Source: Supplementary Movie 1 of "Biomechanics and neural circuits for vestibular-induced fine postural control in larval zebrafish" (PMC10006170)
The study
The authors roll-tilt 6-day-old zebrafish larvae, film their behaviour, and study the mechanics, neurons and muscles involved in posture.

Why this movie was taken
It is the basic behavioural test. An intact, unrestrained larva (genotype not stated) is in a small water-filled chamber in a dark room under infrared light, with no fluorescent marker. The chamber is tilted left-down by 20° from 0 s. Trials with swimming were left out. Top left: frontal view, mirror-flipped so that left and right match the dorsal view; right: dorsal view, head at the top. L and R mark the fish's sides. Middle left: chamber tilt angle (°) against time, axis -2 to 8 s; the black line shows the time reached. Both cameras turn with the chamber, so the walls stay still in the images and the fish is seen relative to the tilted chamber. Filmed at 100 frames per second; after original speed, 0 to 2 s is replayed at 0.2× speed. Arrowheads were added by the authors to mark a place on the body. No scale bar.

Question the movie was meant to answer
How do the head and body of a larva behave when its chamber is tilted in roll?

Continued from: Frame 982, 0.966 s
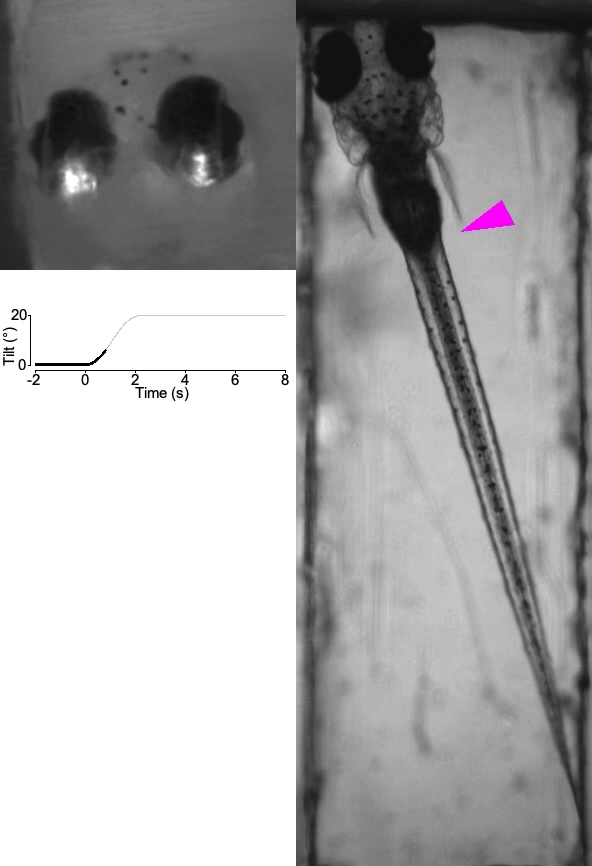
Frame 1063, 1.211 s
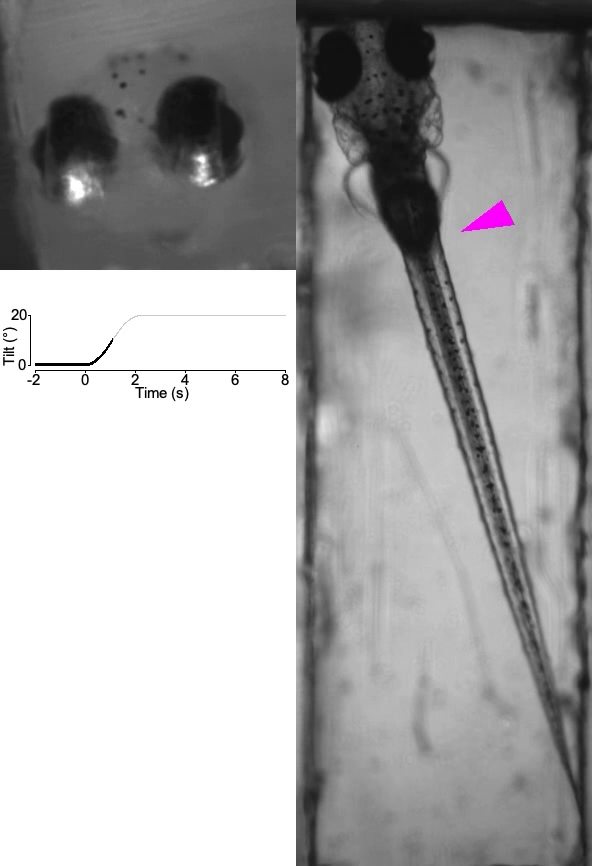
The larva is still being tipped over, faster than its response can yet oppose, while the bend near the swim bladder is held and deepens slightly. By the plot's clock about 0.25 s passes (0.85 to 1.1 s), and the chamber goes from about 6° to 10°. The left eye sinks while the right nearly keeps its height, adding about 3-4° of roll and putting the head roughly 9-10° left-down to gravity, still close to the chamber's angle.

The rear of the swim bladder edges slightly further left while the eyes and tail stay in place, increasing the right-side concavity by a little under 1°. This fits sustained, weak contraction of right-side trunk muscle driven by a growing utricular signal. The change is small, but the fish still lies almost square to the dorsal camera, so little of it can be projection.

Both pectoral fins fold against the body, then begin to swing out together, the left slightly wider. The head keeps tipping through both phases, so the fins show no clear righting effect. If the bend generates torque, it is not yet enough to halt the roll.

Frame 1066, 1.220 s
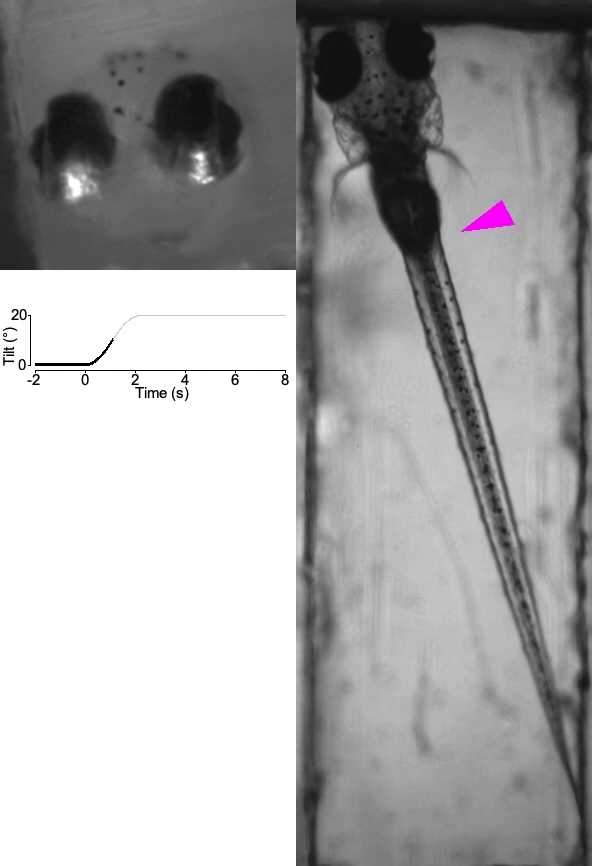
The larva makes one quick outward fin stroke while its slow postural state stays the same. The plot's clock barely advances from about 1.1 s, with the chamber near 11°. Both pectoral fins, which were curved back along the trunk, swing away from it nearly symmetrically, presumably pulled by their abductor muscles. The right now spreads at least as widely as the left, so the slightly wider left fin I noted before was not a lasting bias.

As the fins open, both eyes and the head spots rise slightly together, with no clear change in the height difference between the eyes. That fits a small lift or nose-up pitch rather than roll, and supports the earlier link between fin movement and head bobbing, though one stroke cannot prove it.

The swim bladder and adjoining trunk do not shift at the arrowhead. The slight bend is therefore unchanged by this stroke, consistent with slow, steady trunk-muscle activity separate from the fins, though that activity remains unseen.

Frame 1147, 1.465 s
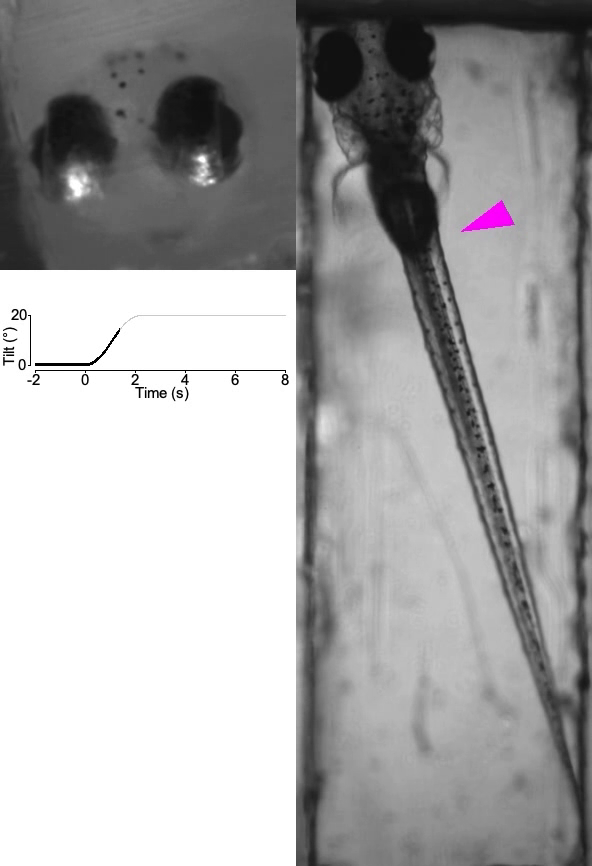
The larva has stopped going over, although its chamber has not. The plot's clock runs from about 1.1 to 1.4 s and the tilt from roughly 10° to 14-15°, yet the right eye stays above the left by the same amount. The head therefore holds about 10° left-down to gravity while the chamber turns another 4°, the first clear sign that something opposes the roll.

The bend deepens over the same interval: the swim bladder and front trunk shift further left at the arrowhead while the eyes barely move, adding about 1° of right-side concavity. Sustained contraction of right-side trunk muscle, driven by the utricular tilt signal, could explain this and would put buoyancy on the lowered side. The trunk's pigment row also moves toward the right flank, as expected when the fish lags behind the turning dorsal camera, so a little of the shift may be projection.

Both pectoral fins fold back and stay folded for most of the interval, reopening only at its end, so fin strokes are unlikely to explain the check. The tail makes no strokes.

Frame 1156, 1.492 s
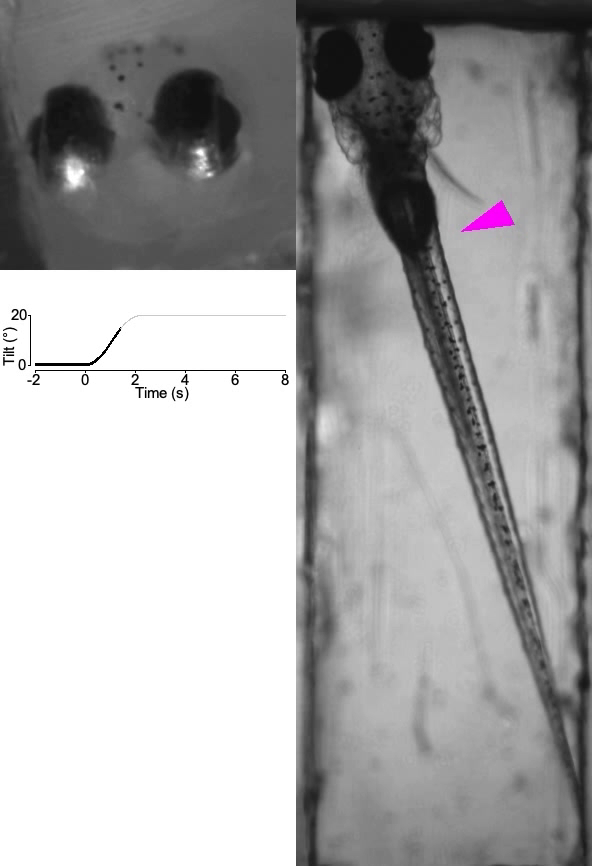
The larva makes another quick outward fin stroke, while its slower postural response does not measurably change. Only about 0.03 s passes near 1.4 s on the plot's clock, with the chamber still near 15°. Both pectoral fins begin curved back and swing outward together, presumably pulled by their abductor muscles. The right stays spread; the left then becomes hard to follow, perhaps turned edge-on or out of focus, so its apparent absence is not good evidence of one-sided drive.

As the fins open, both eyes and the head spots rise together with little change in the eyes' height difference. This repeats the lift or nose-up pitch seen with the earlier stroke, strengthening the link between fin strokes and head bobbing rather than roll.

The swim bladder and adjoining trunk hold their slight leftward offset at the arrowhead, and the tail makes no stroke. A bend that persists through a fin stroke fits steady, weak contraction of right-side trunk muscle, although the interval is too short to test whether it produces righting.

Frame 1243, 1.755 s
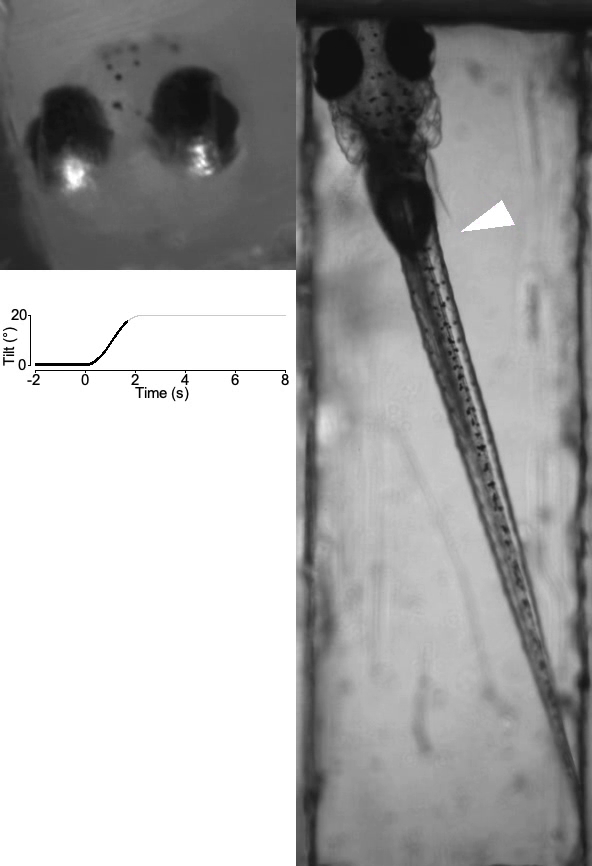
The larva keeps resisting the roll, and its bend near the swim bladder approaches its deepest. The plot's clock runs from about 1.4 to 1.7 s and the tilt from 15° to roughly 18°. The eyes' height difference grows by only 1-2°, so the head is about 10-12° left-down to gravity and falls further behind the chamber.

The swim bladder and adjoining trunk relax slightly midway and then move further left while the eyes and tail nearly stay in place, ending about 1° more bent than before, roughly 6° of right-side concavity in all. Projection may contribute a little, because the fish now looks rolled several degrees right-down to the dorsal camera. Sustained right-side trunk-muscle contraction under vestibular drive fits, but is unseen.

The right pectoral fin folds; the left folds, bows outward once and is then lost from view, and the right begins to reopen. The concavity persists throughout, so it does not depend on one fin position.

The arrowhead reverts near the end, while the bend is close to its greatest, so it marks the rise of the bend rather than its whole duration.

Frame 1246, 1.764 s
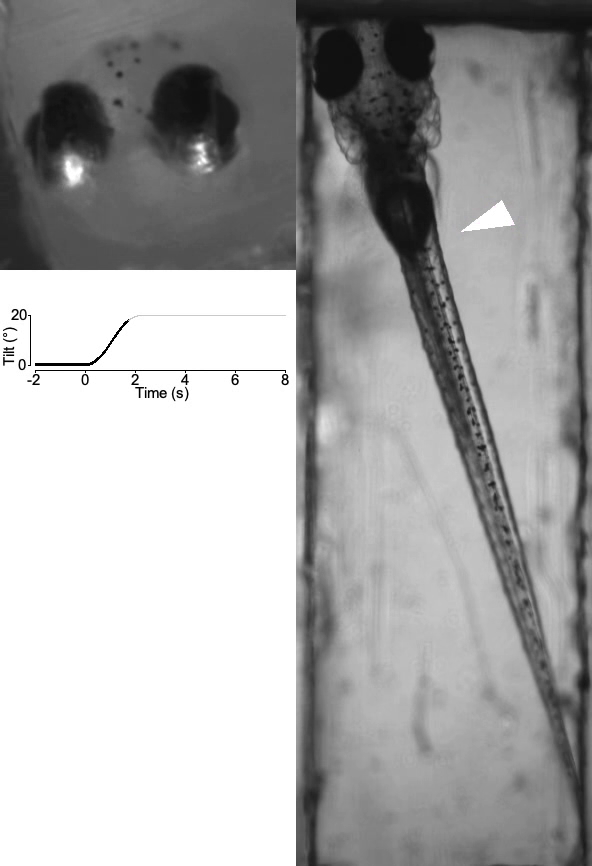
The larva starts another pectoral fin stroke while keeping its slower postural state. Only a few hundredths of a second pass near 1.7 s on the plot's clock, with the chamber close to 18°. The right fin changes from a nearly straight, backward-slanting blade to one bowed outward near its base with its tip trailing beside the trunk. This is probably early abduction, with water drag bending the flexible fin, but a pass through the fold cannot be excluded. The left fin is not clearly seen to open.

Both eyes and the head spots rise slightly together, repeating the bob seen with earlier strokes. The left eye may rise a touch more, but this is within the bobbing and is not evidence of righting.

The swim bladder and adjoining trunk keep their slight leftward offset and the tail makes no stroke, so the bend is unchanged. Steady right-side trunk-muscle activity remains plausible but unseen, and the utricles are probably still signalling left-down roll.

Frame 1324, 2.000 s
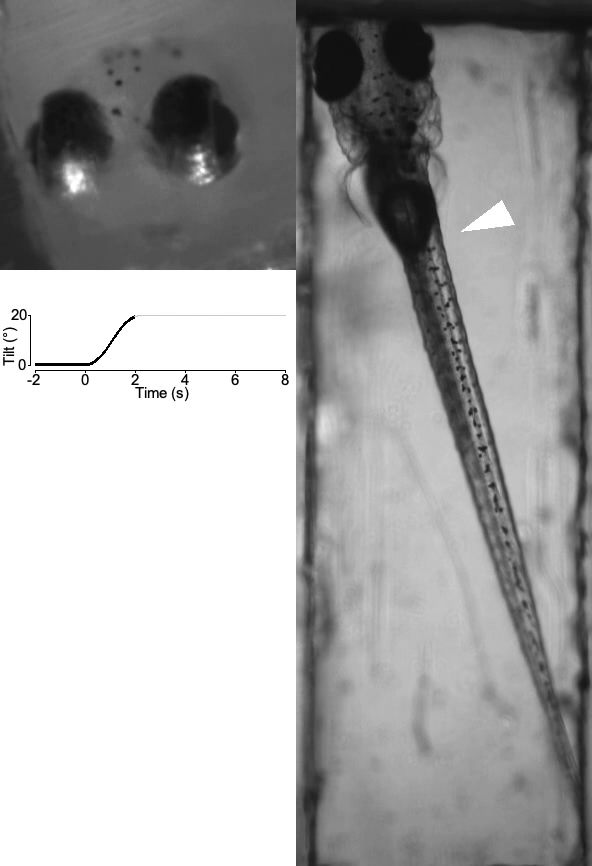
The larva has begun to right itself before the chamber has quite stopped: the tilt creeps from about 18° to nearly 20° (plot clock about 1.7 to 2.0 s), but the head turns the other way. The right eye sinks more than the left, a roll of about 2° toward upright, leaving the head some 8-10° left-down to gravity, about half the chamber's tilt. Earlier, the eyes levelled when the head bobbed up; here it ends lower, so bobbing is a less likely explanation.

The bend peaks at the start of the interval and then eases: the swim bladder and adjoining trunk move back rightward, giving up about a third of the right-side concavity. In the replay, then, the bend starts about 0.4 s before the head stops going over and is deepest as the head turns back. That is the order expected if right-side trunk-muscle contraction, driven by utricular signals, moves buoyancy toward the lowered side. Its easing may reflect falling vestibular drive, though this is a guess.

The right pectoral fin opens, supporting my early-abduction reading; both then fold and bow outward again. The tail makes no strokes.

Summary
The larva floats with gas near its weight, and a tilt of the chamber carries it over. From other work, vestibulospinal neurons respond to sustained tilt, largely through the utricle (PMC9908314); neither these cells nor trunk muscle can be seen here. Times are on the plot clock. The chamber wall tilts in the frontal view, so that view shows roll relative to gravity, while the dorsal camera turns with the chamber. Before 0 s the larva is upright and straight. As the chamber tilts (0 to about 2 s), the head goes over with it until about 1.1 s, then holds at roughly 10° left-down while the chamber continues to 20°. From about 0.65 s the swim-bladder region shifts toward the lowered left side, making the right side shallowly concave; this bend peaks near 1.7 s at about 6°, then relaxes. The head starts back at about 1.7 s, turns fastest between 2.4 and 3.2 s, and by 3.5 s is level or a few degrees past it, where it stays until 8 s with no swimming. The likely mechanism is right-side muscle contraction moving buoyancy toward the lowered side, which turns the fish upright.

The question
The movie answers this well for one trial. The head first rolls with the chamber, then resists, then rights fully without swimming. The right eye is raised at 1.1 s (frame 1.220 s), less so at 2.0 s (2.000 s), and the eyes are level at 2.85 s (-1.120 s) while the chamber stays at 20°. The body bends near the swim bladder, ear-up side concave, before the head stops going over (0.966-1.755 s in the replay), and straightens as the head comes level. The bend begins while the fish still rolls with the dorsal camera, so it is not a projection effect. One trial cannot show that the bend causes righting, or that muscles and utricles drive it. The companion movies support the idea: a larva without pectoral fins still rights, whereas one with a deflated swim bladder bends but stays tilted.

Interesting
1. The bend relaxes while the head is still tilted. It is deepest near 1.7 s, with the head about 10° over, and less than half as deep by 2.5 s, before most of the righting. The drive may follow the speed of roll as well as its angle, or drag may delay the body's turn. Fairly confident of the order, not the cause; test with graded and held tilts and muscle calcium imaging.

2. The pectoral fins beat about three times a second before, during and after tilt, and the head bobs with the strokes. In larvae such strokes are thought to mix water for skin respiration rather than to stabilise the body (PMC4097112). Confident about the bobbing, less about function; test by correlating fin phase with pitch and roll, and by varying oxygen.

3. The fish may overshoot. At the end its eyes lie about 7° right-down but its head spots only about 2°. Eye counter-rotation or pitch may explain the difference. Moderate to low confidence; test with three-dimensional tracking of eyes and skull, which would also separate late trunk curvature from projection.

